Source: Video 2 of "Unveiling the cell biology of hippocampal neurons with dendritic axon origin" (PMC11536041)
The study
The authors use dissociated hippocampal neurons from E18 rat embryos to study axon-carrying-dendrite (AcD) neurons, in which the axon emerges from a dendrite instead of the cell body. They examine how this shape develops and the properties of the axon initial segment (AIS).

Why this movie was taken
It is part of the description of AcD neuron development. Untreated, unlabelled neurons on a gridded glass-bottom dish (the thick bright and dark outlines are probably grid marks) were filmed by phase contrast from 6 h after plating, every 3 h for 5 days; printed clock 6 to 120 hours. Single panel. The cell was classed as AcD afterwards, by MAP2 (dendrites) and ankyrin-G (AIS) staining. Author marks: black arrow, cell body of the recorded neuron; orange arrowhead, precursor neurite; white arrowhead, axon; white arrow, AIS region; yellow arrowhead, AcD; pink arrowhead, stem dendrite (the shared root of axon and AcD). Scale bar 50 µm.

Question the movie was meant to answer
How and when do the axon, the AcD and the stem dendrite of this neuron arise?

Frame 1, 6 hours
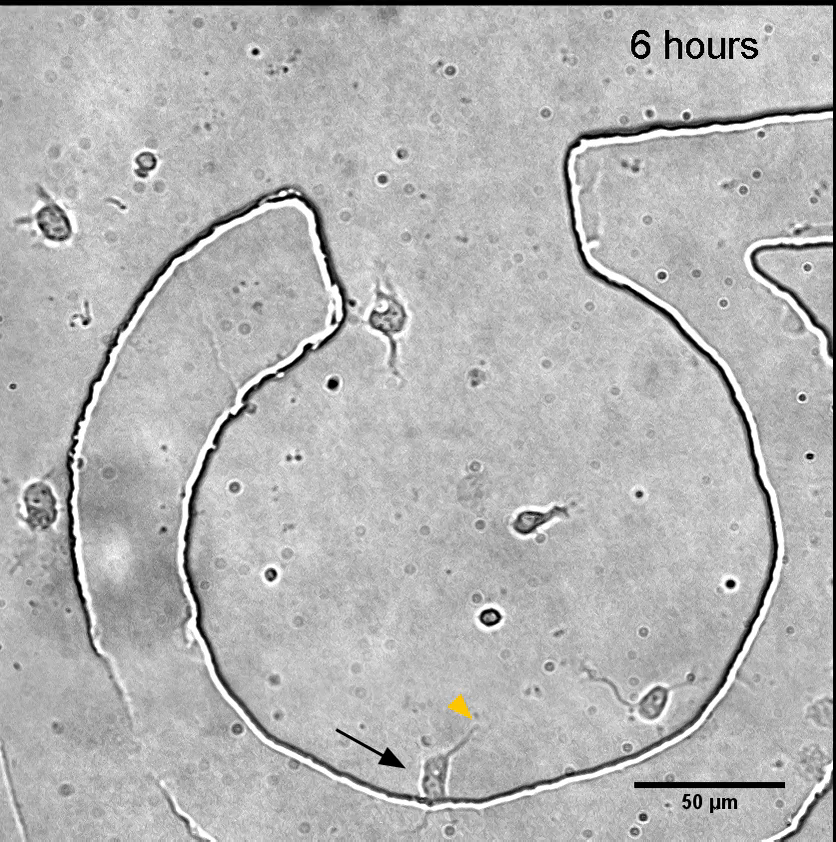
These are hippocampal neurons taken from an embryonic rat brain. Dissociation has stripped them of their original processes, so each must rebuild its polarity alone on the dish. In such cultures, neurons typically first put out several short, similar neurites, driven by actin-rich growth cones and stabilised by microtubules. Within a day or two one neurite usually outgrows the rest and becomes the axon, and the others mature later into dendrites. Ankyrin-G then builds the initial segment, where action potentials start, in the proximal axon. In an AcD neuron the axon leaves from a dendrite, so the two share a root, the stem dendrite. The film asks how one cell arrives at that layout.

At 6 hours the recorded neuron is at the beginning of this process. Its small cell body has settled against the grid mark and extends one clear, thin neurite, roughly 15 µm long and unbranched: the precursor marked by the authors. A fainter process leaves the opposite side, just beyond the mark, so the cell probably has at least two neurites already. Neighbouring neurons are similarly young, with a few short neurites each and no obvious long axon. Nothing in this cell's shape yet separates axon from dendrite, and phase contrast cannot show whether molecular polarity has already begun inside the precursor.

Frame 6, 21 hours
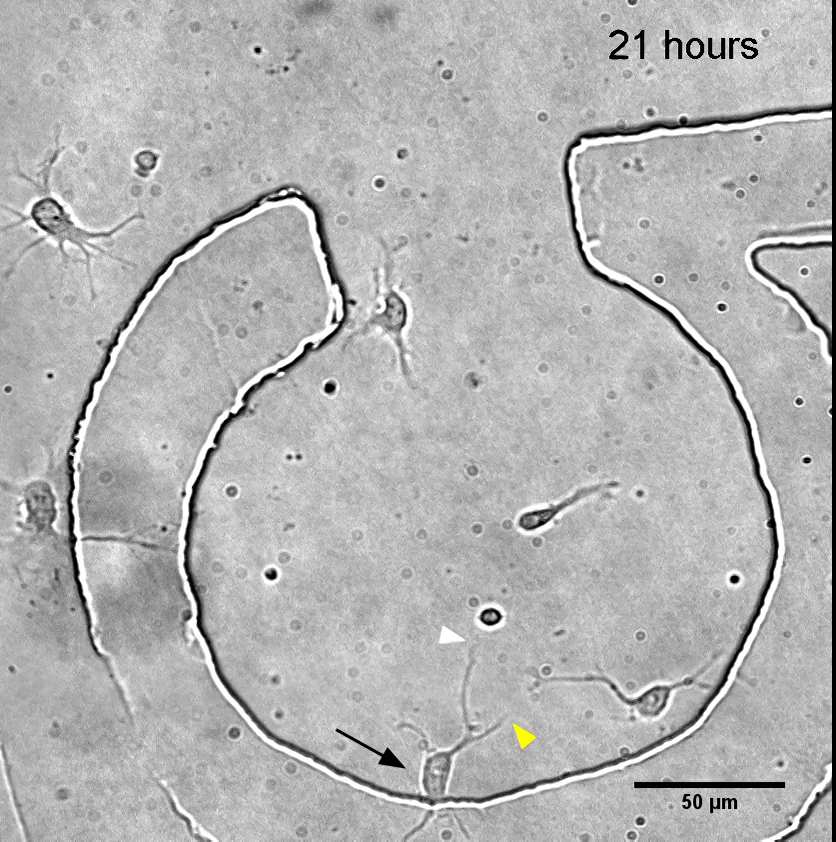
The precursor neurite has become a forked process, laying down the AcD geometry before the cell is a day old. Until 15 hours it only lengthens, bending sharply a short way from the cell body. By 18 hours a short side branch leaves the shaft near that bend. By 21 hours this branch, the future AcD, is about 15 µm long, while the original distal shaft, marked as axon, reaches roughly 30 µm beyond the fork. The shared root of about 10 µm is in the position of the later stem dendrite.

The new branch appears well behind the leading tip, which argues for collateral sprouting rather than growth cone splitting. Such branches usually begin as actin filopodia that microtubules then invade, probably here too. The axon label is retrospective: identity cannot be read from shape, though the older arm is already longer.

The cell also extends other short neurites, some past the grid mark, so it is multipolar. Neighbours elongate processes too, without copying this fork.

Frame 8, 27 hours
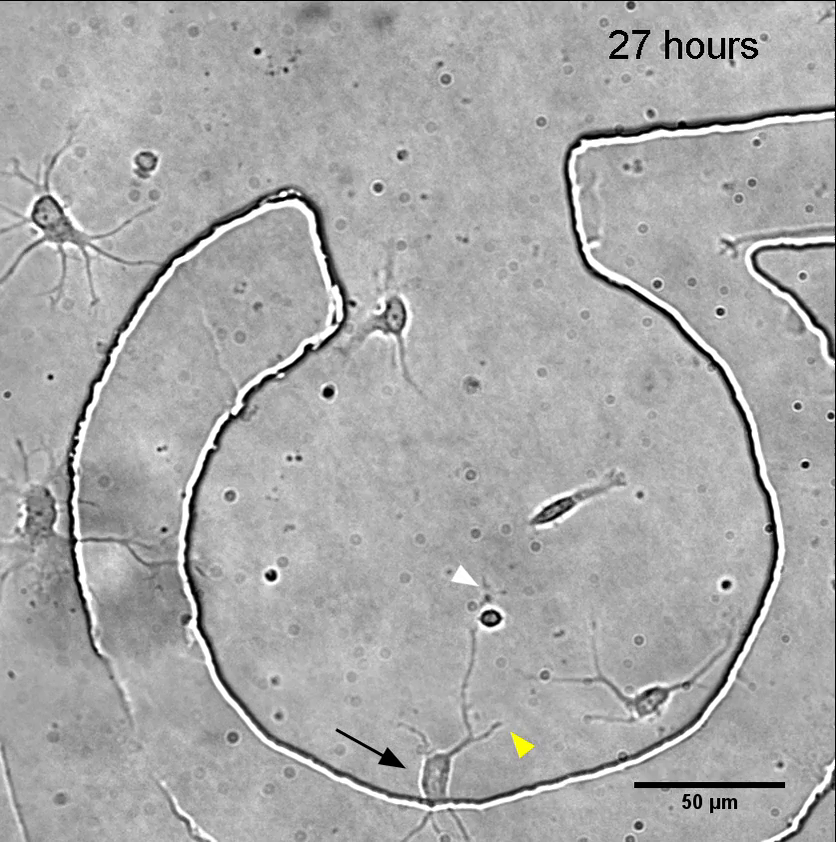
The two arms of the fork are now growing very differently, the first visible sign of polarity in this cell. The axon-marked arm extends from about 30 to 50 µm beyond the fork, mostly after 24 hours, and its splayed growth cone now lies past the small round body in its path. The AcD branch thins at 24 hours and recovers by 27, but stays near 15 µm. The cell's other short neurites also change little, and the stem keeps its length.

In cultured hippocampal neurons, a growth spurt by one neurite usually accompanies axon specification, with microtubule stabilisation and membrane delivery favouring that process. The same is probably happening here beyond the fork, so a shared root does not force both arms to grow alike. Shape alone cannot show whether an initial segment has begun to assemble.

The neighbour to the right now also sprouts a side branch from a neurite shaft, so early forking is not unique to the recorded cell, as my last note suggested.

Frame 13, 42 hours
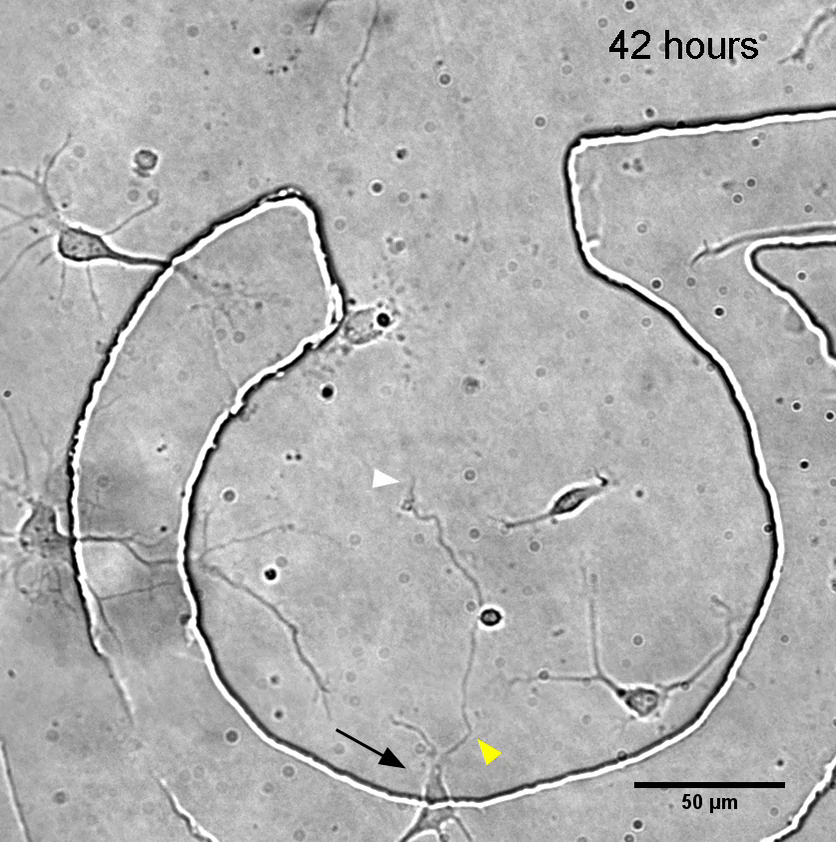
The recorded neuron gives up most of its side branch before its axon surges. The axon-marked arm stalls near the small round body from 27 to 36 hours, so the earlier spurt was not steady growth. During that stall another neurite of the same cell, the left-facing one, lengthens from about 15 to nearly 40 µm by 30 hours and is back under 20 by 33. Dominance was therefore not yet settled; in other hippocampal neurons, neurites likewise lengthen and retract in bursts before one is specified as axon (PMC4805541). Meanwhile the AcD branch thins, recovers at 33 hours, and by 36 has shrunk to little more than a stub at the bend, where it remains. The axon then advances to about 60 µm beyond the bend at 39 hours and roughly 90 µm by 42. Tubulin and membrane freed from the branch may help, though the order alone cannot prove competition; release from a local obstacle is another possibility.

My 21-hour note was premature: the fork marks a branch site but did not secure a lasting AcD.

By 42 hours the cell body has slid mostly past the grid mark, drawing out a narrow trunk that may lengthen the shared root. The left neighbour's process also extends and branches, while the neuron by the upper grid edge pales amid debris, probably dying.

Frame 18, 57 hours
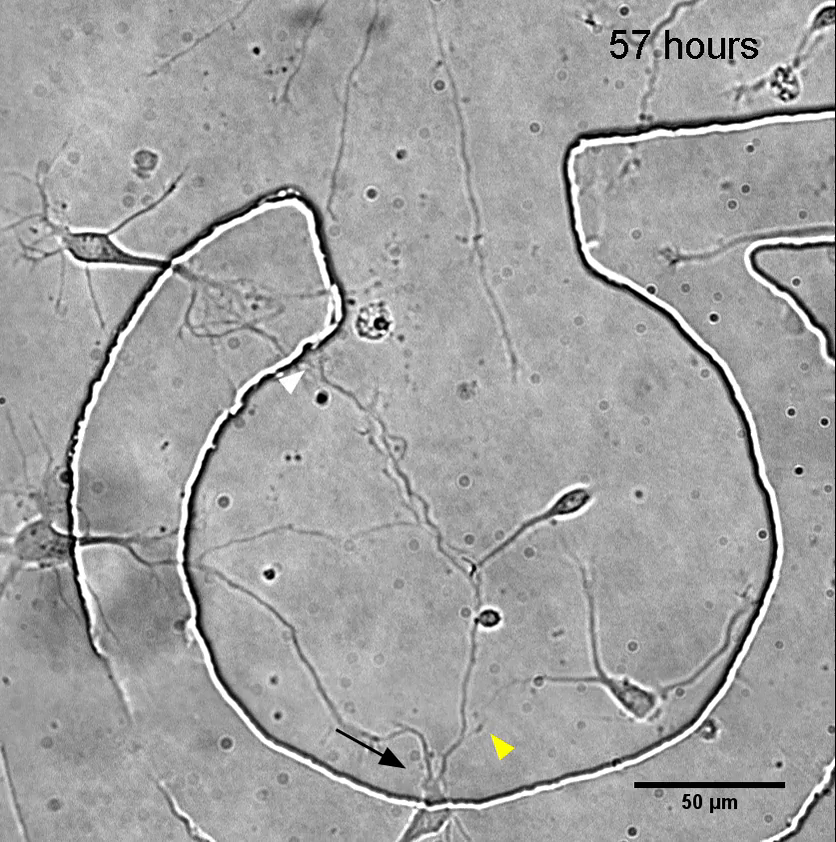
The recorded neuron keeps investing in its axon while the AcD site stays nearly dormant. The axon goes from roughly 90 to at most 140 µm beyond the bend, and unevenly: until 51 hours its growth cone mostly wavers and changes heading, and by 57 the authors mark its tip at the grid edge. The AcD is still only a stub of a few micrometres, its tip hard to tell from a neighbour's thin process approaching the same spot. The soma stays past the mark, and the point where the stem and the left-facing neurite part sinks about 5 µm toward it.

The cell also gains partners. By 48 hours the bipolar neuron, which withdraws its opposite process, and the left neighbour have both sent processes to the axon shaft, and the bipolar cell's process stays attached. By 57 hours the recorded cell's own left-facing neurite also bends over and joins the left neighbour's second process. A second, straighter strand then lies along the crooked distal axon and reaches the mark. It could be an end branch of the axon or a foreign process fasciculating with it, and phase contrast cannot decide. Contact is not proof of a synapse.

The pale neuron at the upper grid edge has collapsed into a granular sphere, supporting death.

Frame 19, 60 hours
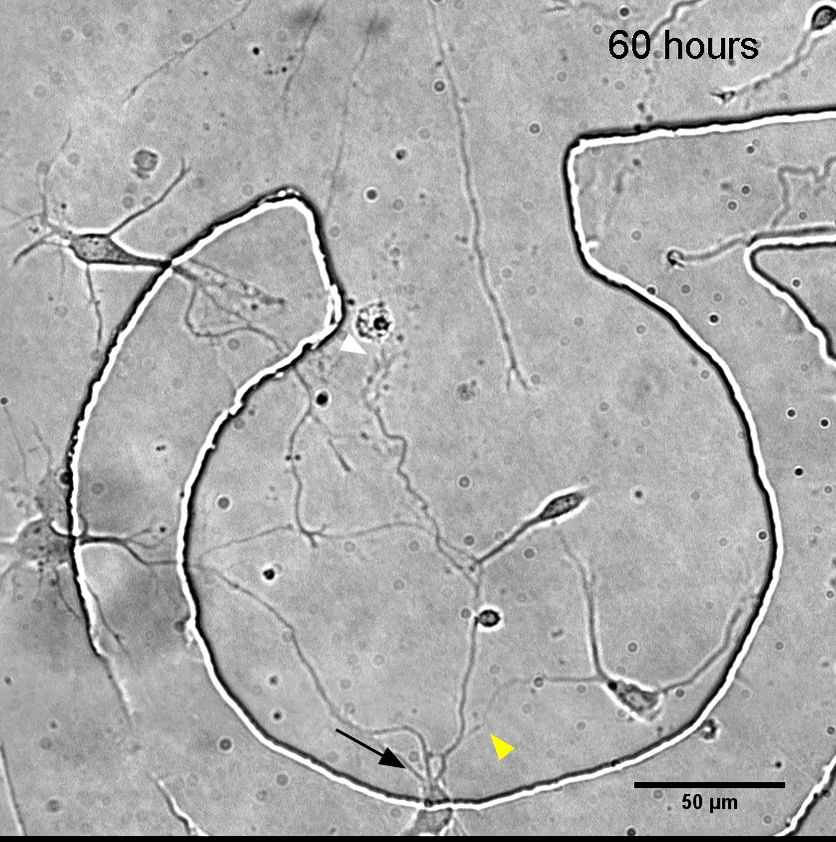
The recorded neuron's axon keeps its old course and loses the reach toward the grid mark. The crooked shaft seen at 54 hours is still there and now ends in fine side twigs below the granular dead cell, about 140 µm from the bend and some 10 µm past its 54-hour tip. The strand that pointed at the mark at 57 hours is gone. An axon can retract one end branch while keeping another, probably through local changes in growth cone adhesion and microtubule support, but that strand may never have been part of this axon.

The upper-left neuron offers the alternative. It has pushed a process across the grid mark and forked it, and one branch has gained about 60 µm in three hours and now meets the left neighbour's process. It emerges just where the recorded axon seemed to end at 57 hours, so that strand was quite possibly this neuron's, and the axon's real advance slower than it looked.

The AcD remains a stub, still hard to separate from the neighbour's approaching process.

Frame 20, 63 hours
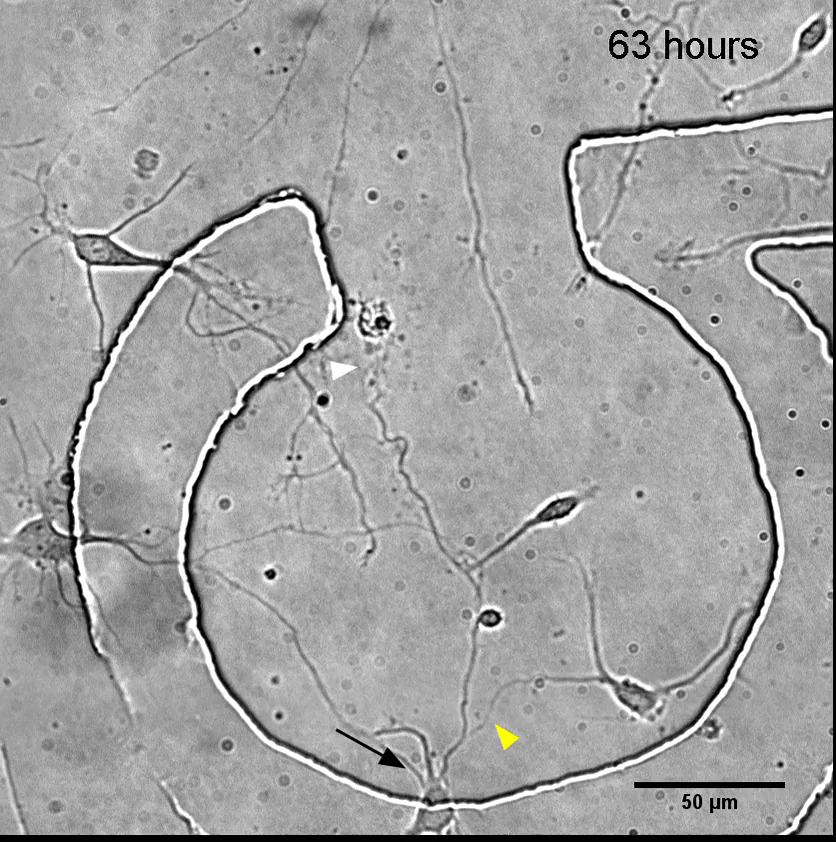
The recorded neuron's axon makes no net advance. It still ends near the granular dead cell, and its fine end twigs are fewer and fainter, so the terminal is probably exploring and pruning. The course change at 60 hours has not yet led to renewed growth. At the AcD site, the stub and the right neighbour's process now form an almost continuous thin line. They have probably met, but phase contrast cannot place the boundary or tell touching from overlap, so this is not evidence of AcD growth.

Other neurons show that growth has not stopped in the culture. The upper-left neuron switches branches: the one that surged before 60 hours thins and partly withdraws, while its sister gains about 30 µm and crosses the left neighbour's process. Unequal microtubule stability between sister branches could produce such a swap. By the upper right mark, a blunt, rounded tip reopens into a splayed growth cone, probably as actin-driven protrusion resumes.

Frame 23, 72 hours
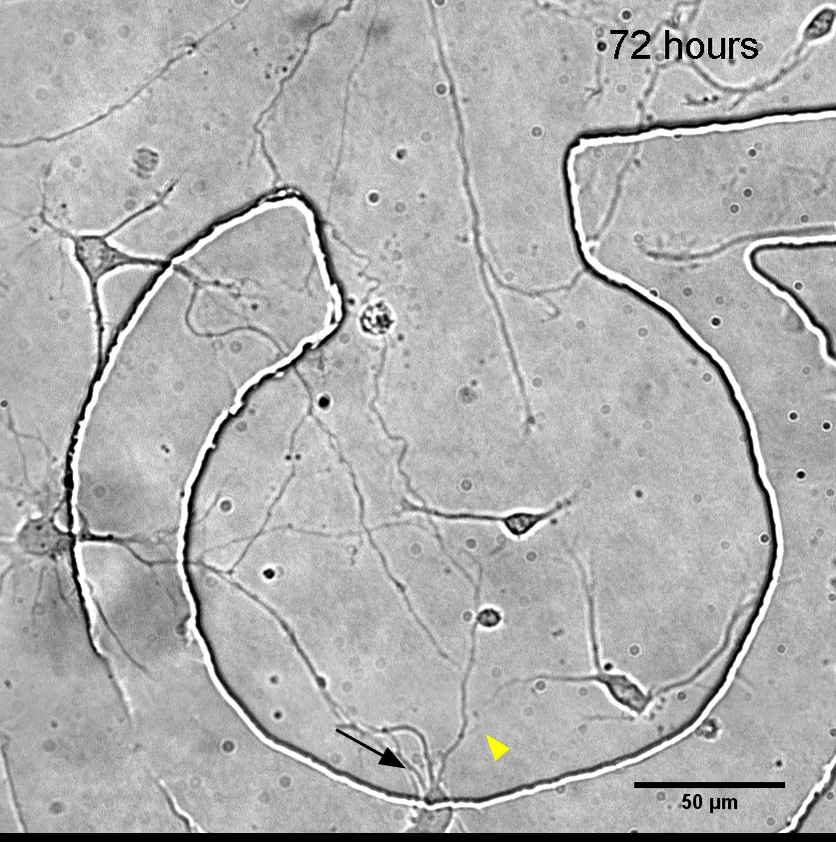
The recorded neuron resumes axon growth. At 66 hours the authors mark its tip on a strand that runs from the granular dead cell across the grid mark, about 30 µm; by 69 that strand is abandoned and the axon instead follows a new path along the mark toward its upper corner, roughly 50 µm of new reach. By 72 hours a bold strand continues past the corner to the field's edge, another 60 µm or so, along the line of a thin foreign process that had stopped short of the corner at 69. Growth along that process would explain such speed, but the true tip is ambiguous.

The AcD site also wakes briefly. By 69 hours the stub has become a distinct branch of about 12 µm with a splayed tip, then shrinks again by 72. "Nearly dormant" was therefore too strong: the site can still build a growth cone but cannot yet keep the branch, probably because microtubule support is insufficient.

The bipolar neuron forks its leading process, drops its old contact and holds the axon farther along, while its soma shifts about 13 µm. This resembles migratory translocation, with actomyosin and dynein probably moving the soma. The upper-left neuron's surviving branch gains about 45 µm and nears the recorded axon.

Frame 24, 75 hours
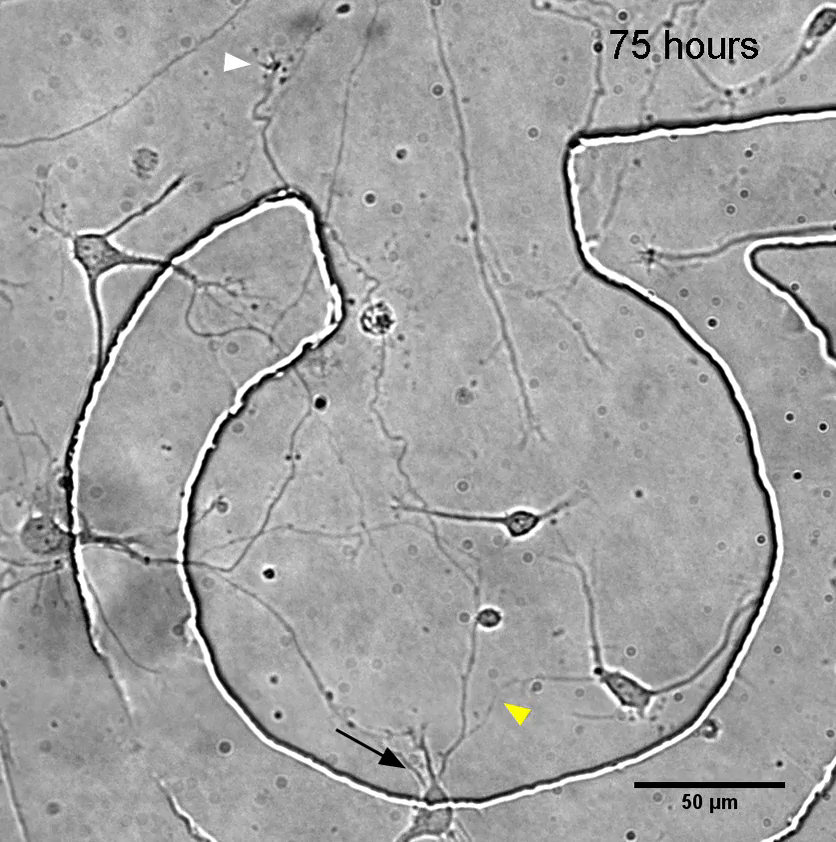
The recorded neuron is rebuilding its AcD at the old branch site. The stub left at 72 hours is again a thin, distinct branch of nearly 20 µm, reaching toward the right neighbour's faint process. A gap seems to remain between them, which supports real regrowth over mere overlap. Actin-driven protrusion and microtubule entry probably restarted, but earlier branches of this length collapsed.

The axon's splayed tip is now marked about 40 µm beyond the grid's upper corner, short of the field's edge that a bold strand reached at 72 hours. Only a faint line continues there. Either the axon pulled back some 20 µm and reopened its growth cone, or the outer part of the earlier strand belonged to another process.

The recorded cell's left-facing neurite, joined to the left neighbour's process since 57 hours, loosens that contact: it shortens to a stout stump with short, splayed tips, and only a thin thread still bridges the two cells. The cell thus retracts one neurite while rebuilding another. The upper-left neuron's branch approaching the axon thins and withdraws by about 40 µm, so it formed no lasting contact.

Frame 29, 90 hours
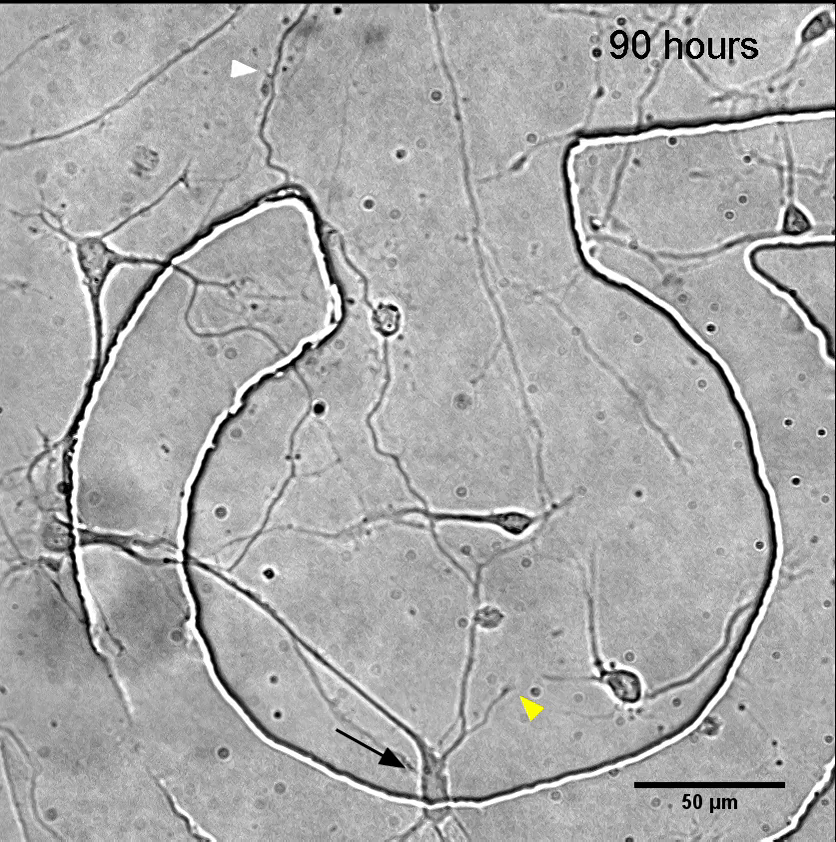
The recorded neuron withdraws axon and AcD together, then rebuilds both. The axon first advances to 78 hours, then retracts roughly 80 µm by 84, back beside the grid mark near the dead cell. The AcD, which had met the right neighbour's process, shrinks to about 10 µm. By 90 hours the AcD is a sturdier branch of nearly 25 µm. The axon passes the corner again: the authors mark its tip about 40 µm beyond, although a bold strand continues to the field's edge. Such a shared setback weakens my 42-hour idea that the arms compete for material; a cell-wide shift in contractility or microtubule stability is a better guess.

After 84 hours the soma also shifts about 5 µm across the mark toward the fork, and the stem shortens from about 17 to 12 µm. At the same time the cell's own left-facing neurite, again joined to the left neighbour, straightens into a thick, taut strand, while a thinner strand stays slack below it. Tension along it may have pulled the soma, alongside actomyosin and dynein.

From 87 hours a second, thinner strand runs beside the stem, from the axon just beyond the fork back to the soma. It may be a new neurite adhering to the axon base or a split in the stem, and it complicates the picture of a single shared root.

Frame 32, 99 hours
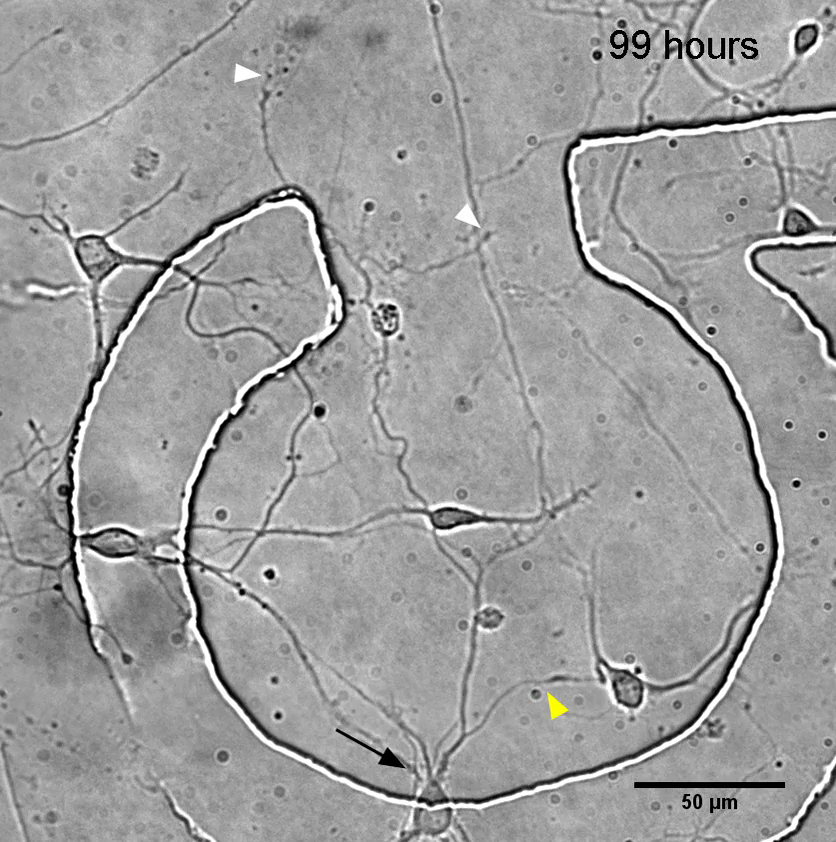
The recorded neuron rebuilds both arms after another AcD setback. The AcD shrinks from about 25 to 10 µm by 93 hours, partly recovers by 96, then reaches roughly 40 µm by 99, where it meets the right neighbour's process. This is its strongest extension so far, though contact blurs its exact tip.

The axon also divides its growth. A collateral near the dead cell, marked from 93 hours, extends about 40 µm by 99 to reach a long foreign process. Meanwhile the older branch thins, beads and withdraws from the field's edge, probably through local microtubule loss, so failure is branch-specific this time.

The soma slides about 5 µm back across the mark, and the stem lengthens again to about 16 µm. The left-facing neurite, taut at 90 hours, thins to a faint thread as the left neighbour's soma moves about 15 µm closer, which fits my tension idea without proving it. The thin strand beside the stem persists. The bipolar neuron's soma translocates about 20 µm to the axon.

